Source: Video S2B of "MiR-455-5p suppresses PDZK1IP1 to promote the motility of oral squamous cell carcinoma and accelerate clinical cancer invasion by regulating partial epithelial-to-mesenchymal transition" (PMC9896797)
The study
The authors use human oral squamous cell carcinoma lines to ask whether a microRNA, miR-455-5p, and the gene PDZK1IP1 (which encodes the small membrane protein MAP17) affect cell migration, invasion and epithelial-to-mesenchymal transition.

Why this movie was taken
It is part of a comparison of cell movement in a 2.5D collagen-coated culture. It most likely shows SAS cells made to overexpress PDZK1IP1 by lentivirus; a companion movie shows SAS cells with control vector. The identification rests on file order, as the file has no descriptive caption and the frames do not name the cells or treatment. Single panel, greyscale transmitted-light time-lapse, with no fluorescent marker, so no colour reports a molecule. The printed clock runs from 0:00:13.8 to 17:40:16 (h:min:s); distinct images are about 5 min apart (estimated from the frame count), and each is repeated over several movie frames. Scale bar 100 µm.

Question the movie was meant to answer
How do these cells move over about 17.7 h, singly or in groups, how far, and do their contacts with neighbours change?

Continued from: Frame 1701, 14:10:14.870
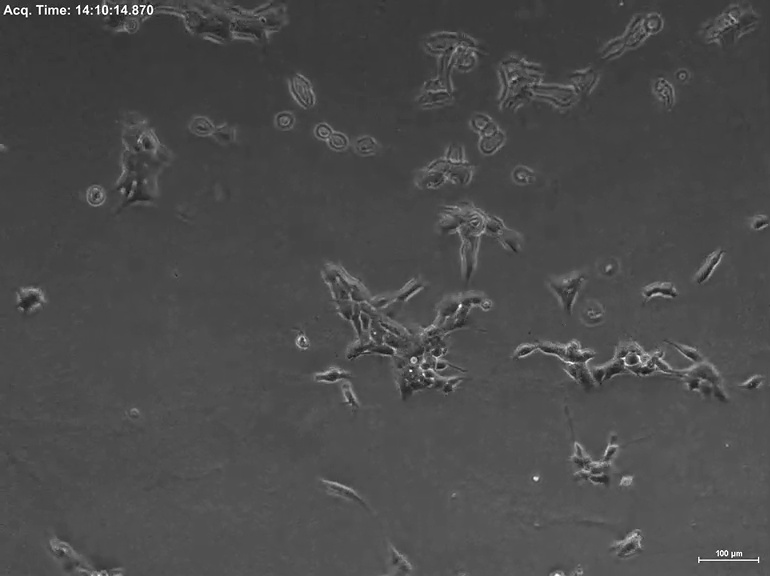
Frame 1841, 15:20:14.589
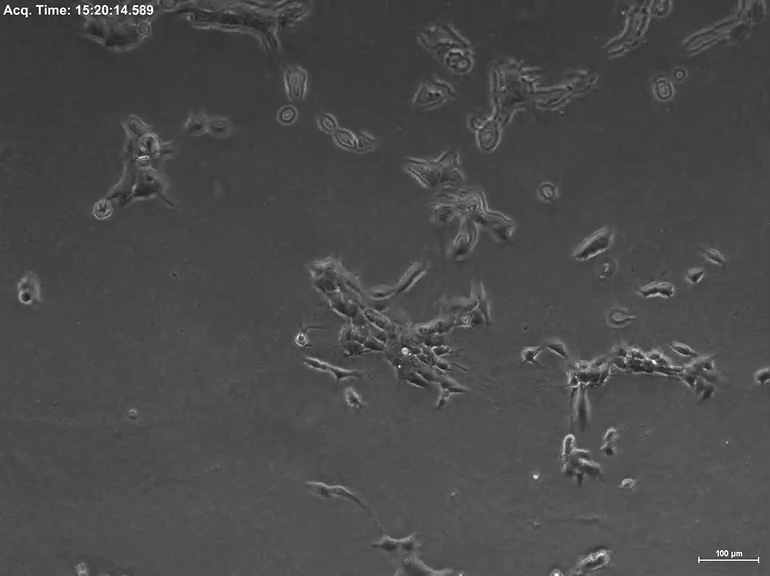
The right-hand row now sends a limb toward the small group below it, suggesting that thin processes or collagen tracks can guide new contacts as well as bear tension. A fine strand has stood above that group since about 12:30; at 14:35-14:40 it meets the row's lower edge and spans the gap. From 14:55 row cells elongate beside it, reaching about 70 µm, while the group raises a finger toward them; their bodies nearly meet by 15:20. Several row cells round up at 14:20-14:40, then pack into smaller bodies, probably some by division. The row's side arm thins and its two cells pull apart.

The main cluster's right lobe makes a brief, thread-thin contact with the spread group's limb at about 14:20-14:40, then both withdraw by 14:50, so it does not mature into a lasting junction. Along the core's free side, spindle cells fan toward the row, where faint streaks suggest collagen aligned by traction.

The cell freed from the star compacts and migrates about 85 µm alone, showing that some cells disperse singly. Higher up, the T-shaped group splits by about 14:20, while the nearby round-cell group joins its neighbour. The lower-edge tether still holds.

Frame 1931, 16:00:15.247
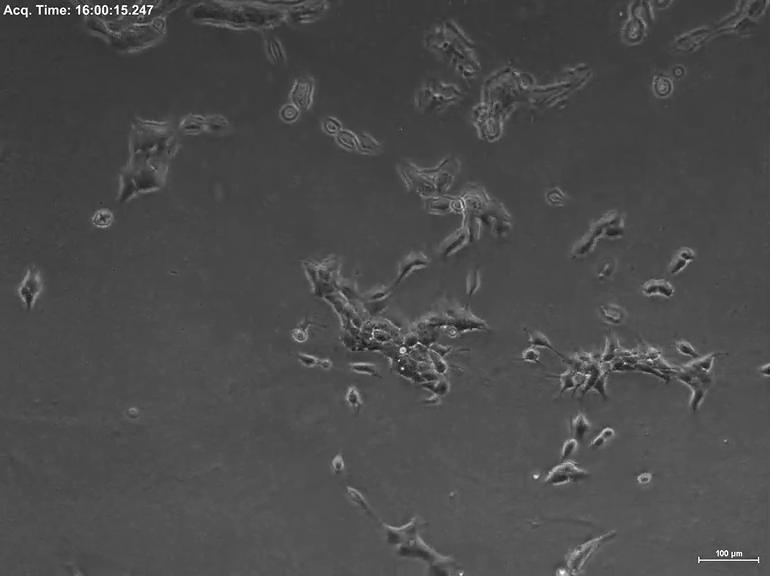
The right-hand row loses the limb it was sending downward, and the freed cell ends up beside the small group below: a break can hand a cell toward new neighbours. The limb narrows at its base by 15:50 and parts from the row by 15:55. The freed cell shortens and lies close to the group's raised finger at 16:00, though joining is not yet clear. The row's near end contracts into a spiky star, suggesting recoil followed by new protrusion, while a side cell reaches it through a thin process.

The main cluster packs its outward fan together but lets a spindle cell pull out of its right arm, held by a thin tail. Its other lobe again approaches the spread group's limb, leaving roughly 30 µm. A round cell in that group may be mitotic.

The lower-edge chain parts by 15:55: its leading body escapes, but the rear keeps its tether. On the far side, the fan-shaped body, now a larger group, spreads smoothly. By 15:35 it lets go of a round cell whose side its pointed corner had touched since about 14:20, and it touches the neighbouring pair by about 15:50.

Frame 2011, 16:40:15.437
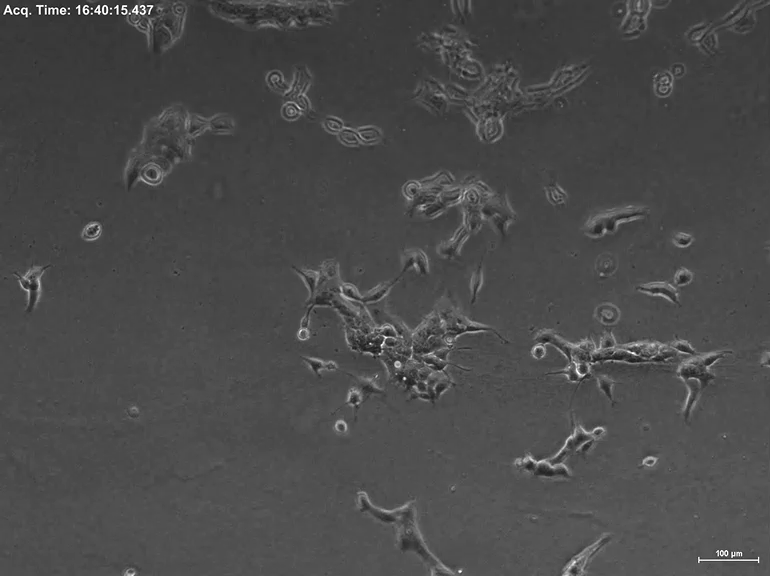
The right-hand row consolidates while sending another cell toward the small group below, so exchange between groups continues. Its spiky near end draws most of its points in from about 16:20, its side cell's thin link thickens into a broad limb, and the middle packs into a smooth cable, probably under shared contraction. One pointed cell slips free below by 16:35, and fine strands, possibly processes or aligned collagen, now span the gap. The cell lost earlier has been incorporated: it and a nearby doublet join the group as one branched chain by 16:30.

The lower-edge tether shortens into a thick arm by 16:35, suggesting contraction of a lasting junction, while the escaped cell moves about 60 µm farther and rounds.

The main cluster keeps its core and extends a thin point toward the row, but still does not meet the spread group's limb. At upper right a round cell doubles by 16:15, probably dividing; the far-side spread group contracts around a newly rounded cell, possibly mitotic.

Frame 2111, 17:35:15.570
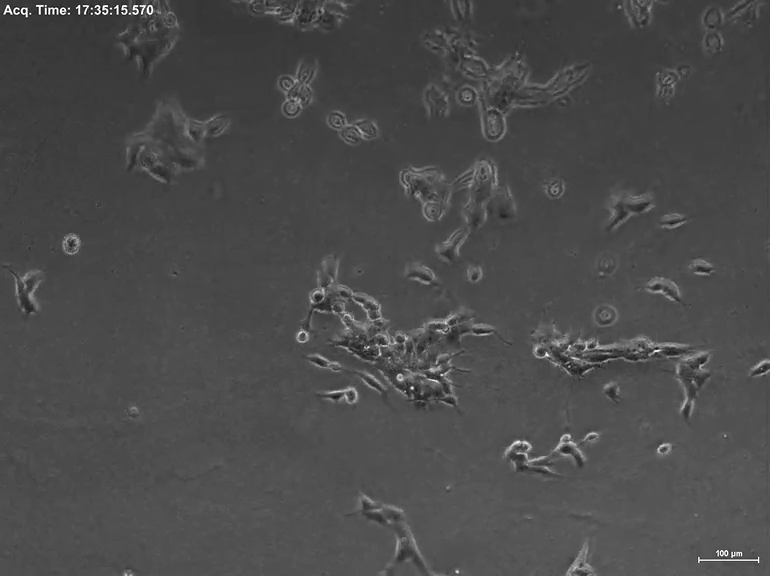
The main cluster pulls one arm back and reattaches it to its own core, so it closes a new internal loop while losing an outer cell. The arm's spindle cell rounds by 16:50 and parts from the arm behind it while still tethered to the outer cell; that thread fails between 17:00 and 17:05, and the rounded cell is doubled at 17:10. It thus loses contacts on both sides around a probable division, although recoil alone could explain the break. The doublet then touches the arm again, and by 17:20-17:25 they form a beaded file that meets cells rising from the core.

On the far side, the round cell in the spread group doubles by 17:00, then flattens as the group broadens, supporting division with daughters staying inside the group. By contrast, the spread group above the cluster thins to narrow links between two bodies, as does the branched group below the row. The row's freed cell stays alone, compact but pointed, so that second exchange is not completed.

The cell that escaped the lower-edge chain ends its solitary run: it reaches a small cell beneath the cluster by 17:00, rounds against it, and the two draw out together by 17:20. Single-cell escape can therefore end in a new contact.

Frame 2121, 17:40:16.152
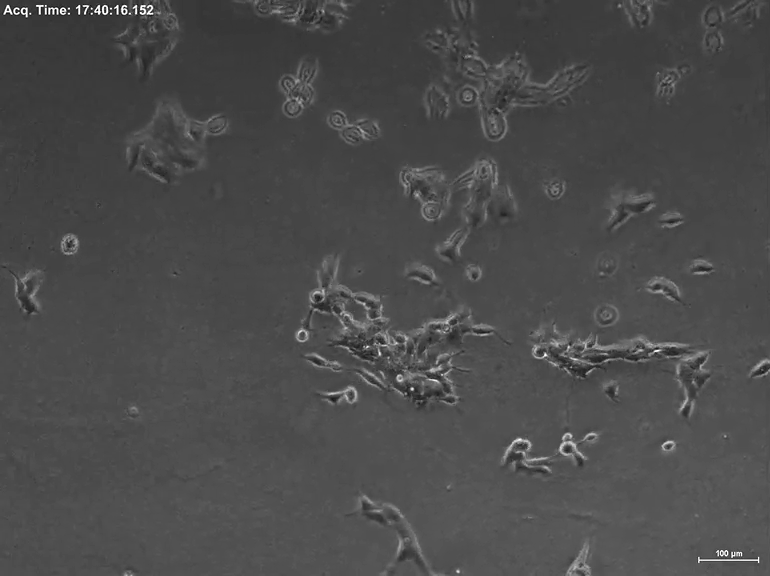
The network barely changes in these last five minutes, as expected if rearrangements build up over tens of minutes. The clearest change is in the branched group below the row, where the central cell rounds up but keeps its thin links to the cells on either side. It may be entering mitosis or losing grip on collagen, and the movie ends before its fate is clear. The fine strand toward the row also persists.

The main cluster keeps its loop and most of its pointed edges, while its lower corner draws in slightly. The row holds its cable, and the small lone cell below it shifts by less than 10 µm. The row's freed cell is compact but still pointed, so it has not let go of the collagen.

Over the whole movie, most movement came from groups that stretched, broke and rejoined, with occasional single-cell escape. Whether MAP17 shifts that balance cannot be judged from this field alone.

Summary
These carcinoma cells behave as small contractile groups: protrusions grip collagen, bodies pull, and cell-cell contacts hold or fail under that load. This mechanism is inferred, because neither force nor molecules were labelled. At the start, one compact cluster anchored a bent chain among scattered cells. From about 2:35 the cluster sent out a multicellular arm. The chain's strand failed by 4:40, yet the same partners rejoined by 6:15. The arm parted at 6:30-6:50 and the rejoined chain snapped by 7:00. The ring that remained opened by 8:35, and its last bridge failed at 10:55. The arch broke at about 11:35, where a cell had rounded; that cell's doublet then joined one of the broken halves (12:30). The star-shaped group briefly linked a long network (13:15-14:00), and its lower cells stayed with the right-hand row. From 15:50 a cell passed from the row to a smaller group. By 17:40 the cluster core persisted with a new internal loop, roughly 50-80 µm from its starting place, depending on how much of its arms is counted. Divisions continued throughout.

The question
The movie answers this partly. Cells move mostly in groups, with occasional single escape (15:20, about 85 µm; and from 15:55, about 100 µm before joining another cell by 17:00). Arms extend about 100 µm in under an hour (3:20), and one fan-shaped body travels roughly 140 µm between 6:15 and 11:00. Much group movement is reversed by recoil, so path length exceeds net displacement. Contacts clearly change: they form, break (4:40, 7:00, 10:55) and re-form (6:15, 12:30, 17:25), while the main core stays cohesive. Without tracking, I cannot give a population average. The companion movie, most likely the vector control, shows the same repertoire: a cluster sends out and withdraws multicellular arms, and links to a neighbouring group, loses it and regains it. These behaviours are therefore not specific to this field. The control cluster grew into one larger, broader mass, but one field each, with different starting layouts, cannot assign that to MAP17. Nothing here shows invasion into collagen or epithelial-to-mesenchymal transition.

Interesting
1. Mitotic rounding may choose where a loaded contact fails. The arch parted beside a cell that then doubled (11:25-11:50), and a cell that rounded at 16:50 lost contacts on both sides before doubling; both doublets soon found neighbours again. Confidence is low to moderate: the strand at 4:20-4:40 and the arch at 7:00 failed with no rounded cell at the break. Other work points both ways: mitotic HeLa, MDCK and MCF7 cells weaken matrix adhesion but strengthen cell-cell adhesion (PMC10104879), while Drosophila epithelial cells lower E-cadherin as they round (PMC7132200). Test: label chromatin and cadherin, compare break rates near mitotic and interphase cells, and block mitotic entry.

2. Groups may find one another through processes or aligned collagen. A fine strand stood above the lower group from about 12:30, two hours before it met the row (14:35) and row cells extended beside it (14:55-15:20); one cell later joined that group (16:30). In tumour organoids, leader cells protrude along aligned collagen (PMC10760762). Confidence is moderate for the sequence, low for guidance. Test: image collagen fibres and membranes together, then cut the strand by laser.

3. The fan-shaped body may move as one polarised unit. It advanced curved edge first, with a tail that was repeatedly drawn out and, by about 9:30, pulled in (8:00-11:00). Confidence is moderate for polarised movement, low for coordination among several cells. Test: count nuclei, image actin and myosin across the body, and inhibit Rac or ROCK.

